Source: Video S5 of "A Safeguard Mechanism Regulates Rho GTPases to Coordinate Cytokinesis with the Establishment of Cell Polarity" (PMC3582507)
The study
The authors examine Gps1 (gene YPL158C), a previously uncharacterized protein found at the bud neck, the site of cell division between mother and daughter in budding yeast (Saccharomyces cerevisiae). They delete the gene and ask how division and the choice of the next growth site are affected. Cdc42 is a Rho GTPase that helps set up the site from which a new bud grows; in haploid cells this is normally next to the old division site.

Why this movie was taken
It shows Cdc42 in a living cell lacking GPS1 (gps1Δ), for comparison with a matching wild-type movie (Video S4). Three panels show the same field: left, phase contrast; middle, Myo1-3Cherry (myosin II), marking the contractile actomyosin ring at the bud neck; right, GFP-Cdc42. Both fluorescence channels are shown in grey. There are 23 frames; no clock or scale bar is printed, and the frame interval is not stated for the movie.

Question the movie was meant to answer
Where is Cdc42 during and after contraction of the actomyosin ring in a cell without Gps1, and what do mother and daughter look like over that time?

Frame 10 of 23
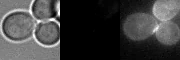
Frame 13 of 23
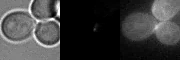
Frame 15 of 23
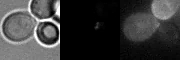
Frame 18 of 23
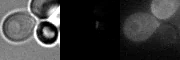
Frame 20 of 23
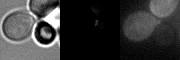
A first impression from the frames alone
The daughter alone fails abruptly while Cdc42 is still concentrated at her division-facing edge. Seen: in frames 13-14 GFP-Cdc42 is a compact patch where the daughter meets the mother. By frame 15 the daughter has lost almost all GFP and turned into a phase-dark shell around a pale centre within a slightly smaller outline, while mother and neighbour keep their signal. Ring closure (frame 7) and several frames with a quiet daughter come first, so failure is late, during septum remodelling and repolarization, not during contraction. Known: only daughters normally secrete septum-digesting enzymes, and Gps1 is reported to sustain Rho1 and restrain Cdc42 at this site. Inference: the daughter's neck wall may be weakened by too little Rho1-driven synthesis, misplaced Cdc42-directed secretion, or unbalanced digestion. One cell cannot establish that Cdc42 persistence causes death.

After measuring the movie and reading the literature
Daughter yeast cell bursts after division without Gps1
In one filmed yeast pair lacking Gps1, the newborn daughter fails abruptly well after the division ring has closed, while Cdc42 is still gathered where she meets her mother; the source paper already reports, counts and illustrates this outcome.

Budding yeast close a myosin ring, wall off the neck, then digest the middle of the wall so that the daughter can leave. Cdc42 marks the next bud and normally moves beside the old neck. This movie follows one pair lacking Gps1.

Two tests the original claim needs cannot be run: dye entry was not recorded here, and the Cdc42 patch cannot be divided between mother and daughter. After the daughter empties, a small peak remains on the mother, but most of the excess signal disappears. Her own edge is therefore neither shown nor excluded.

The sudden failure is real, in 1 of 1 daughter. The ring is gone at frame 8. Her GFP stays level relative to the mother's until frame 14, then falls by more than half in one frame while mother and neighbour hold steady. The same detector finds the visible death in Video S3 and nothing comparable in S1, S2 or S4. In S3, propidium iodide floods the daughter, so rupture is a sound inference for S5. Across the movies, 2 of 3 mutant daughters and 0 of 2 wild-type daughters fail; these were chosen examples, not rates.

Several measurements weaken the story. Cdc42 is past its peak at failure, and shrinkage is within error. Myosin re-forms at the junction before death, which the first reader missed, but it also re-forms in all three surviving pairs with that marker. What differs is place: about 2-4 pixels from the old ring around the time of death and about 6 at the end, against 11-16 at the end in survivors. That fits regrowth within the old neck, from one cell without drift correction.

The paper already says this. It reports lysis in 30-40% of mutant daughters and links it to Cdc42 returning to the neck, citing this video. Figure 4A apparently shows this cell, 38% of 16 against no such case in 20 wild-type cells. Figures 7D and S12 show further daughter deaths. The authors propose rebudding in the neck plus a poor septum, supported by mutants that stop such rebudding and grow better although the septum stays thin.

The reader's weak wall and misplaced Cdc42 are thus largely the authors' explanation. Directed secretion by Cdc42 and excess digestion are untested. Digestion fits the timing but poorly explains why a minority of thin-walled daughters die.

Still open is why only the daughter breaks. Side-resolved Cdc42 and dye entry in many pairs, with and without chitinase, would test it. The finding is correct in outline and already published.

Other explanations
1. Daughter-specific digestion breaks the thin septum and Cdc42 is incidental: about 15%. For: only the daughter dies; failure comes about 7 frames after ring loss, about 14 min if frames are 2 min apart, after the time Figure 3B assigns to chitinase delivery, so timing does not exclude it. Against: over 95% of mutants have septum defects but 30-40% of daughters lyse, and bud1 deletion rescues growth without repairing the septum. Needed test, chitinase or Ace2 removal, cannot be run here and I found no such data in the paper passages searched.
2. Light or tag stress: about 5%. Against: mother and neighbour survive the same exposure, 0 of 2 wild-type movies show death, and 20 of 20 wild-type cells are normal. No untagged, unilluminated mutant control was seen.
3. Focus shift, floating or bleaching: under 2%. Against: one-frame, daughter-only loss without recovery for nine frames.
4. Death causes the Cdc42 and Myo1 accumulation: excluded for this cell by order.
These are probabilities for the main cause; remaining about 3% is other.

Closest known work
PMC3582507 (source; opened): nearest. Same video, apparently same cell, same outcome and same Cdc42/Rho1 explanation. Left as new: only the per-frame numbers and the Myo1 offset in one cell.
PMC7328677 (opened in passages): review of Gps1, Rga1, Nba1 and Nis1 blocking Cdc42 at division sites; passages seen do not discuss daughter lysis.
PMC4951512 (opened in passages): review of polarity and cytokinesis; the passages returned did not discuss Gps1 or lysis.
PMC4038553 (not opened; abstract): post-contraction Rho1-GTP through other genes.

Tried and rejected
Gradual leak before failure: no, ratio flat in frames 7-14. Cdc42 maximal at failure: no, peak at frame 10. Marked shrinkage: not established. Myo1 return as a sign specific to death: rejected, seen in 3 of 3 survivors. Clear mother-side or daughter-side assignment of Cdc42: not possible; my first draft leaned too far to the mother. Automatic Cdc42 peak tracking after frame 14 in S5 jumps to the neighbour and was not used. S2 brightness is auto-scaled or noisy, so only ratios were used. Searches for a digestion account in this mutant found none, which does not prove absence.

